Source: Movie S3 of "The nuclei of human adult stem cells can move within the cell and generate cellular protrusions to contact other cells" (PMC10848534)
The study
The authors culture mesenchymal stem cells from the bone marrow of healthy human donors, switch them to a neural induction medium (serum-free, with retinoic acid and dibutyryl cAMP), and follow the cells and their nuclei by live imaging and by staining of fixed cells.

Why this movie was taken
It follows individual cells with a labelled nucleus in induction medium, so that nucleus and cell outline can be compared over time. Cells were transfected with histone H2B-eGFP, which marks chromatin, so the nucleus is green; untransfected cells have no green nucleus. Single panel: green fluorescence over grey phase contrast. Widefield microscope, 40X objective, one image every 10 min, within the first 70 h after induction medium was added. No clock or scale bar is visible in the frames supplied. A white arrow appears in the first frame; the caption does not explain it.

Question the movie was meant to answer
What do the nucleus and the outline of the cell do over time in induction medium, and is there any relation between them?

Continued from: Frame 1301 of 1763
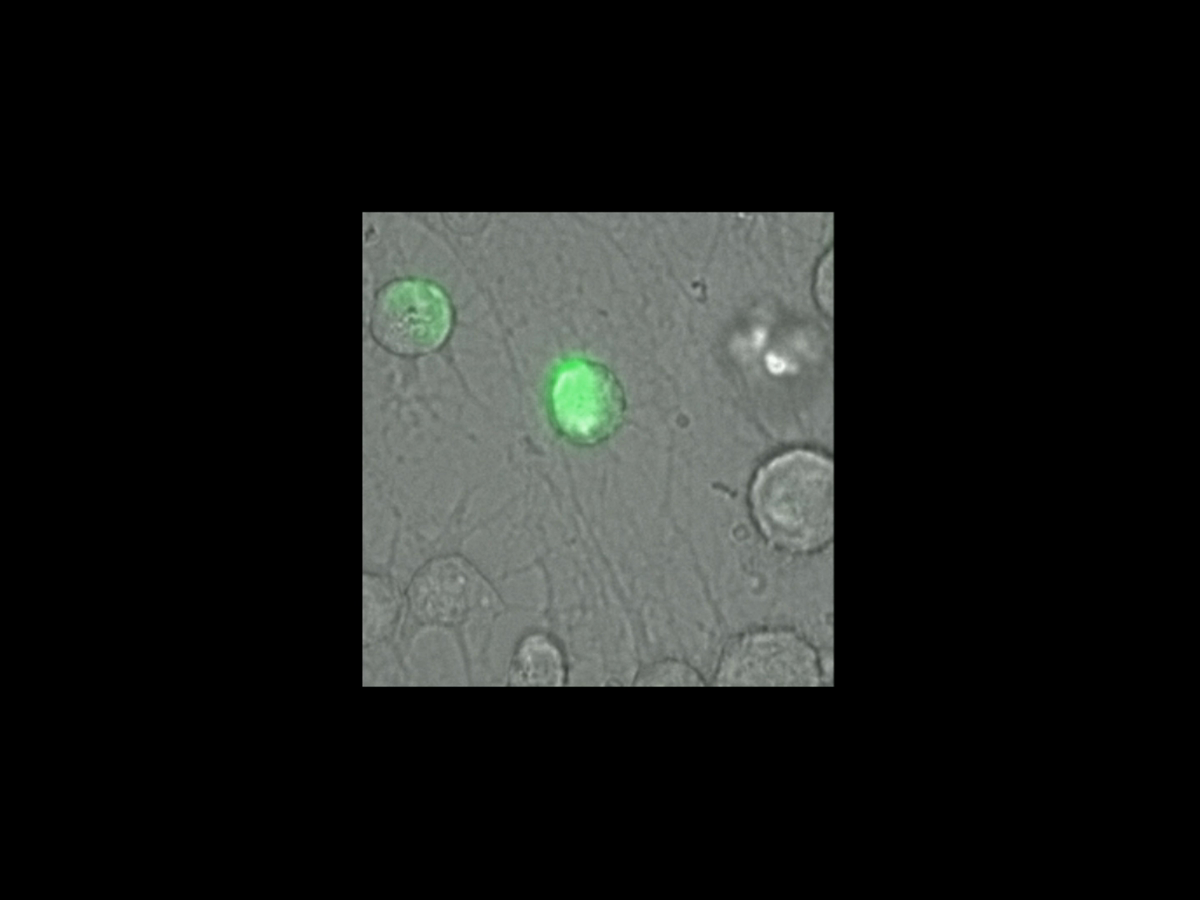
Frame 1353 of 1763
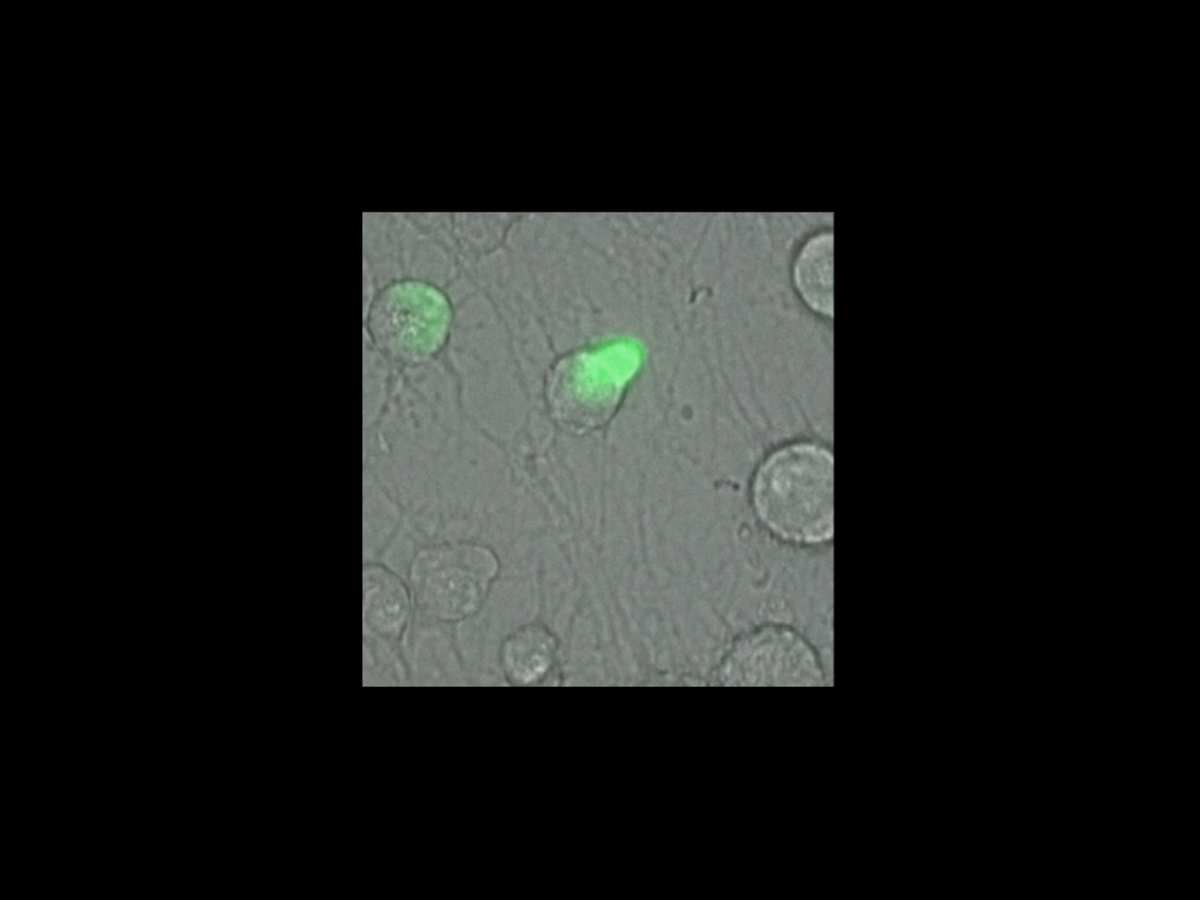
The arrowed cell's compact form proves temporary: it soon separates again into a nuclear lobe and a cytoplasmic body. For most of the interval it stays nearly round while its H2B-eGFP nucleus shifts from one flank to another and almost fills the outline. Then, at the end, the nucleus becomes a club, its bright narrow end projecting from the cell and its broader, dimmer base still inside. The cytoplasm loses its tight circular border. One image earlier, a blurred H2B-eGFP lobe already projects beyond a border that is still round. The lobe was therefore probably pointing partly along the viewing axis and tipped into focus, rather than forming all at once. What made the lobe is not visible; cortical contraction pushing the nucleus into a weak spot, or cytoskeletal pulling, could do so. Neither condensed chromosomes nor a second nucleus appears.

The first round cell keeps its circular outline and its chromatin around the granules, which move toward the opposite flank. The unlabelled conical cell draws in its corner, then extends a blunt lobe late, while the small lower oval cell rounds. Cell shape thus remains reversible, without lasting neurites.

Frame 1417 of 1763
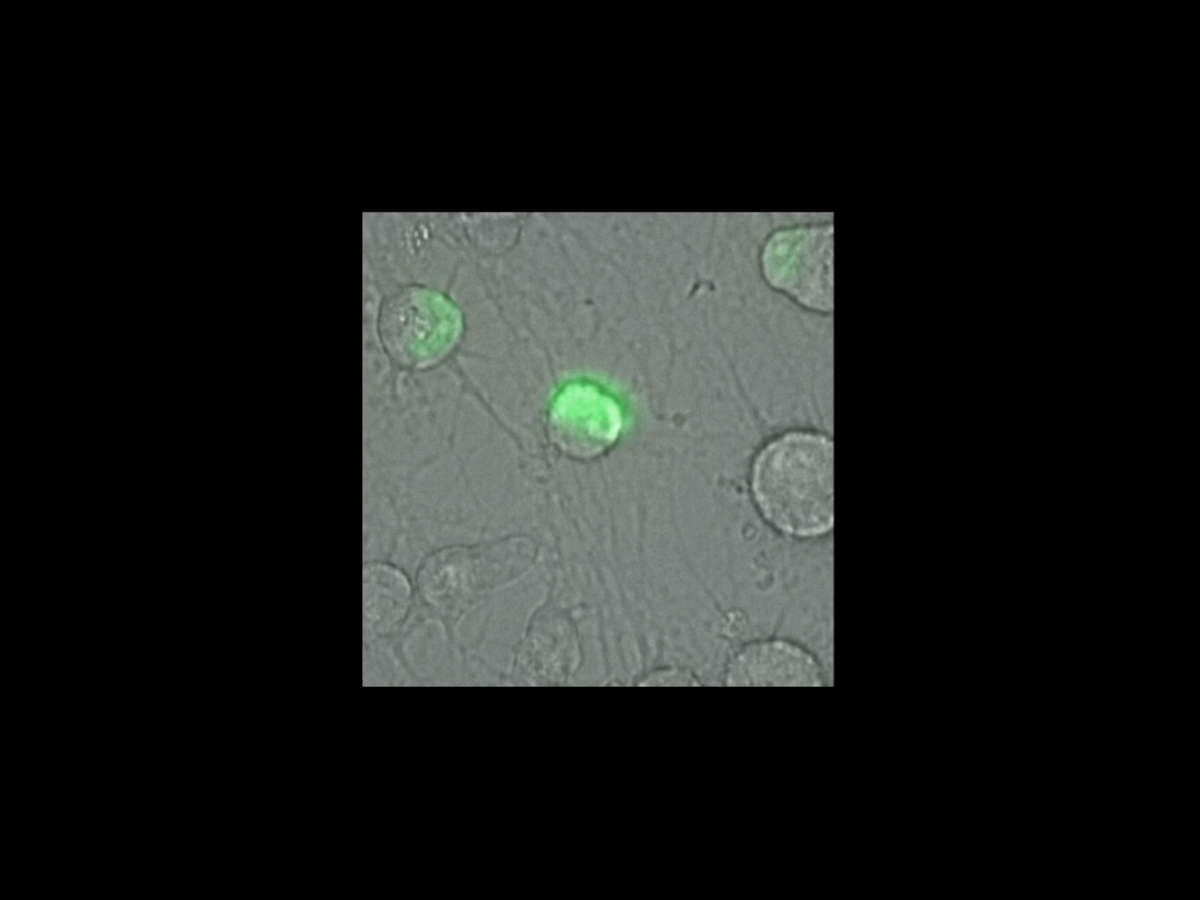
The arrowed cell looks compact again almost at once, but its nuclear lobe is not fully withdrawn. The sharp club is gone in the next image, yet blurred H2B-eGFP keeps projecting past the border on the club's side through most of the interval. The lobe has probably tipped out of the focal plane. Inside the border, the chromatin fills much of the cell, rests briefly against the flank away from the lobe, then caps the lobe's side under a smooth, round outline. Rolling of the whole body or cytoskeletal turning of the nucleus could each do this, and the blur makes the nucleus's apparent area unreliable.

A rounded cell at the field's edge pushes a narrow lobe into view, early and abruptly, with a moderately labelled nucleus inside, and this persists. Nuclear lobes thus form in more than one cell.

In the first round cell, chromatin still cups the granules, and its border becomes slightly angular late on. A fine strand still runs from the same part of its border, straighter by the end; its fixed place fits an anchored retraction fibre. The unlabelled conical cell lengthens its lobe into a thin, lasting extension, and the small lower cell flattens, probably re-adhering.

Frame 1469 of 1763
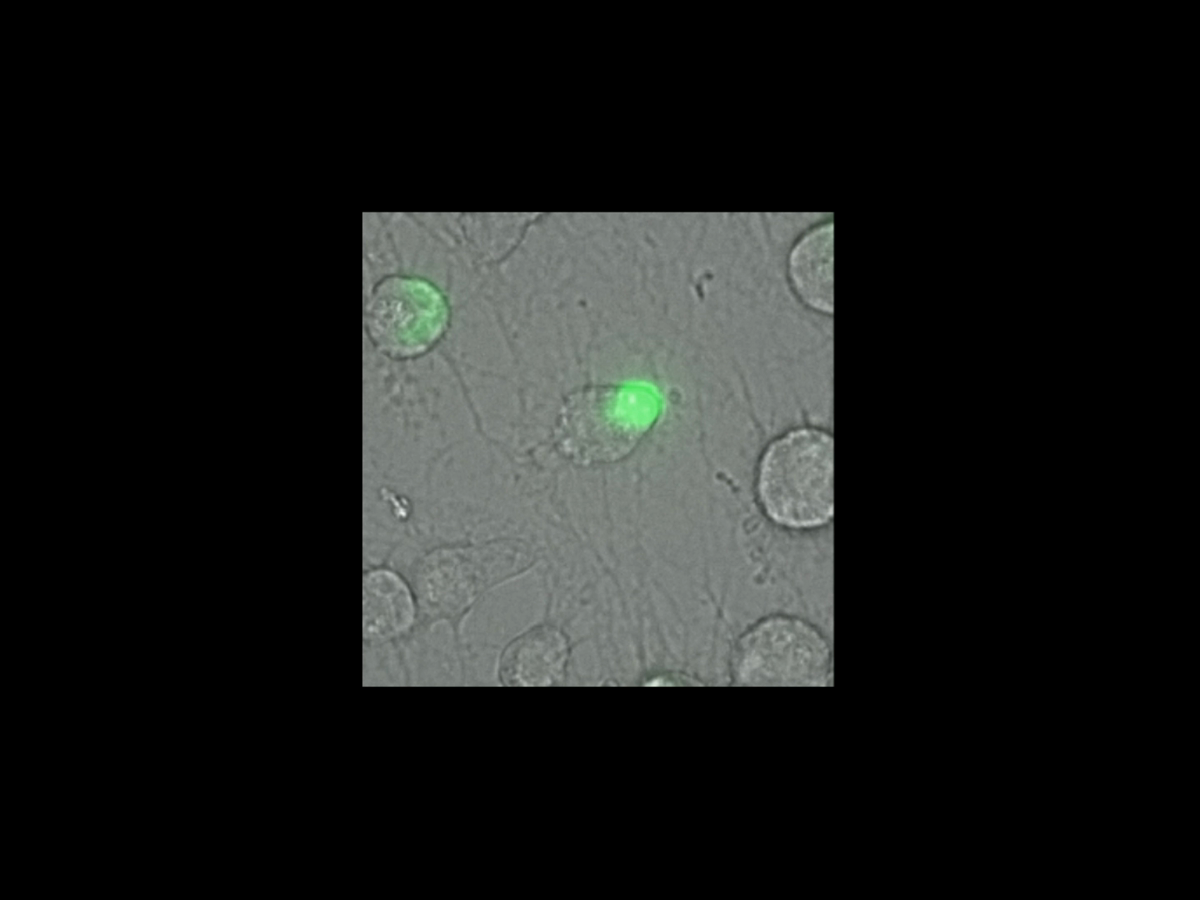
The arrowed cell leaves its compact state and partly re-spreads, with its nucleus settling at one end. Its H2B-eGFP nucleus first swings from a flank cap into an oblique band, then pushes out as a lobe. By mid-interval it is a small bean at the cell's tip, while the cytoplasm behind flattens into a larger, low-contrast oval with ragged edges, probably re-adhering. The nucleus ends shorter and rounder, so it compacts as its cell spreads, opposite to simple stretching by adhesion. Cortical squeezing or displacement by the expanding cytoplasm could explain this, though tilting could also shrink its profile.

The labelled cell at the field's edge draws its nuclear lobe back early and becomes domed, so that lobe did not last. The first round cell keeps its chromatin crescent; its strand persists as the cell shifts, but its attachment remains uncertain. The unlabelled conical cell keeps a broad, thin extension.

H2B-eGFP appears late in a domed cell that straddles the lower edge. It is a separate cell, lying between the two unlabelled ones whose retraction was followed earlier. Those two still show no signal, so the view that cells retract without visible H2B-eGFP stands.

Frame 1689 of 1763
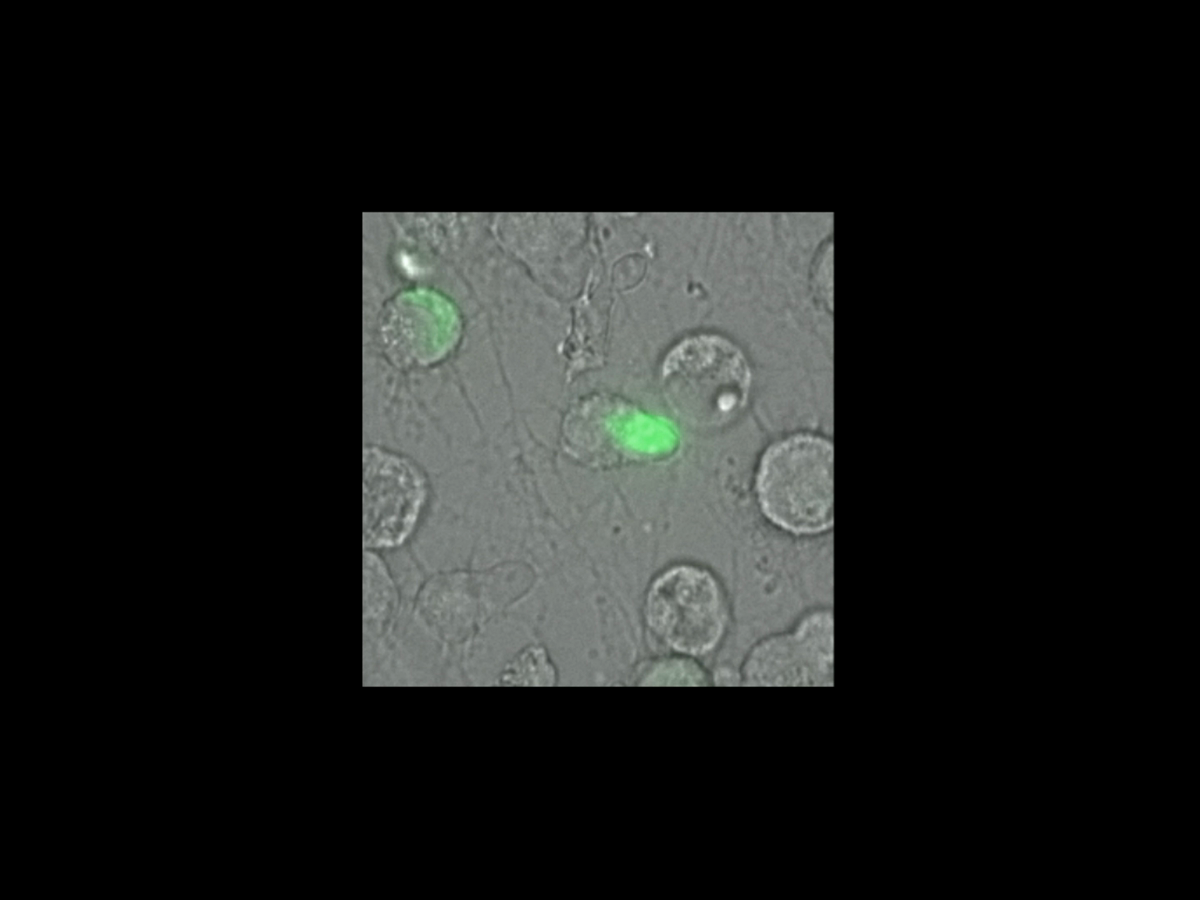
The arrowed cell keeps its new polarity but not a fixed nuclear shape. The H2B-eGFP nucleus stays at the same end of the partly spread, granular body while changing from a rounded lobe to a curved cap, back to a compact oval, to a cap again, and finally to an ellipse projecting along the cell axis. The compaction linked to spreading was therefore temporary. Shifting cortical and cytoskeletal forces probably deform a pliable nucleus, though tilting could contribute; mitotic chromosomes remain absent.

The first round cell keeps its circular border while its chromatin broadens, then thins to a crescent again; the granules stay on one side, so its long rotation has largely stopped. By mid-interval, a granular, blunt-ended process enters from above and persists near the arrowed cell. It is a stronger protrusion candidate than earlier strands, but could be a migrating cell's front or trailing edge; neural identity is unproven.

The small lower cell loses its thin process by mid-interval and later turns abruptly into a shrunken, coarsely granular body, perhaps a dying cell. Three round, coarsely granular cells also appear from one image to the next, one after mid-interval at the field's edge, one late and one at the very end close to the arrowed cell. They probably drifted in after detaching elsewhere, rather than rounding in place.

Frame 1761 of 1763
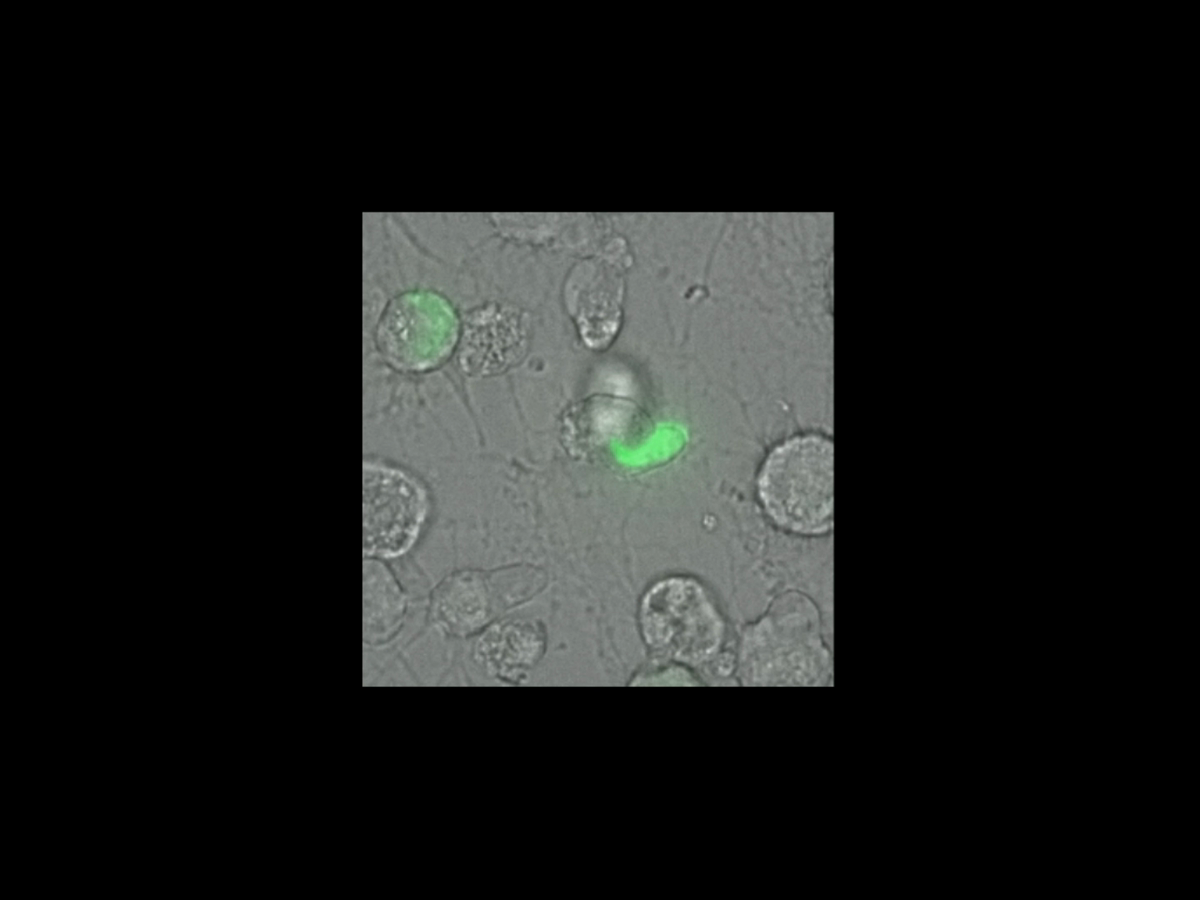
The arrowed cell bends its nucleus again as its cytoplasm bulges into the nuclear side. The H2B-eGFP nucleus stays a projecting ellipse at first, then becomes a bean after mid-interval and finally a longer, curved band around a smooth, clear dome of cytoplasm, while granules stay at the opposite end. Cortical contraction probably drives cytoplasm against a pliable nucleus, though cytoskeletal pulling or tilting could contribute. Drifting bodies touch or overlie the cell early on and again at the end. The bend develops step by step between these contacts, so they are unlikely to be its direct cause.

The first round cell stays circular as its chromatin crescent broadens, so nuclear shape still varies without matching changes in outline.

The process from above reaches the arrowed cell's border early, lifts off again by about mid-interval, then draws back into a compact, pear-shaped body. That makes a migrating cell's end likelier than a neurite, and the contact did not last. The floating round cell beside the arrowed cell goes out of focus, returns to touch the nuclear end in one image, then is gone, supporting drift. Another stays below, while a new granular cell arrives and settles against the first round cell.

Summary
Spread mesenchymal stem cells carry tension between their adhesions, and this tension probably also holds the nucleus elongated. Over about 70 h the cells lose that state one by one, and many then move reversibly between compact and partly spread forms; one labelled cell detaches. The first H2B-eGFP cell rounds by about 6 h (frame 157). It stays circular while its nucleus turns inside it and shows notched, band and crescent profiles. The arrowed cell keeps a straight, elliptical nucleus until about 20 h, although its footprint is already slowly shrinking; by about 46 h (before frame 1269) it covers roughly half its first area. The nucleus bends (by 22 h, frame 557), and by about 30 h (frame 769) it occupies a lobe outside the rounded cytoplasm. The cell becomes compact near 52 h (frame 1301), partly re-spreads near 58 h (frame 1469), and ends with a curved nucleus around a bulge of cytoplasm. Adhesion release, cortical contraction and cytoskeletal forces on a pliable nucleus probably drive this. I saw no mitotic chromosomes and no confirmed neurites.

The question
The movie answers it partly. Cell outlines go from spread to compact, often reversibly, and nuclei move, turn, bend, pinch and recover. The two are related when a cell first retracts: the nucleus shrinks or bends as spreading is lost (frames 53–157 and 557–769). Nuclear position also shapes the outline, because lobes of the border follow the nucleus in the arrowed cell (769, 1353), the weakly labelled cell (625) and an edge cell (1417). The relation is not fixed. The first round cell keeps a circular border while its nucleus turns (289–445 and 829–1417), and the arrowed nucleus varies within a partly spread cell (1469–1689). An earlier study of such cells in neural induction medium also reports rapid rounding, return to mesenchymal form and transient protrusions made by moving nuclei (PMC9712539). In the authors' uninduced companion movie, labelled nuclei stay oval in flat cells for about 20 h, which supports a role for induction but covers less time. Few labelled cells, two-dimensional widefield views and no force or adhesion marker prevent assigning cause. Stress is another reading: a different chemical induction protocol kills over half of rat marrow cells within 24 h (PMC2667250).

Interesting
1. The arrowed nucleus pinches into a knob at the neck (frame 829), then recovers by 1049. This could mean a soft, elastic lamina, perhaps with transient damage. I am fairly sure of the recovery but not of the mechanism. Image lamin A/C, a nuclear-leak reporter and 53BP1 in three dimensions, then inhibit myosin II.

2. Chromatin and granules in the first round cell turn together through about three quarters of a turn in some 20 h (roughly frames 868–1393), then nearly stop. Strands at the border stay in place, so turning inside the cell is likelier than rolling. The authors' companion movie, with fixed cell projections as landmarks, shows the same. Dynein or kinesin acting through LINC complexes could do this; in cerebellar granule cells, loss of Nesprin-2 reduces nuclear rotation (PMC11310688). Track nucleoli, granules and the centrosome in three dimensions, with dynein inhibition or LINC disruption.

3. Neighbouring cells retract at very different times; the arrowed cell, the most strongly labelled, starts late. Adhesion, initial tension or response to cAMP could differ, or H2B-eGFP load could matter. I am sure of the asynchrony but not of a label effect, with so few cells. Score onset in many cells against H2B-eGFP level, paxillin adhesions and a PKA reporter, including untransfected and uninduced controls.

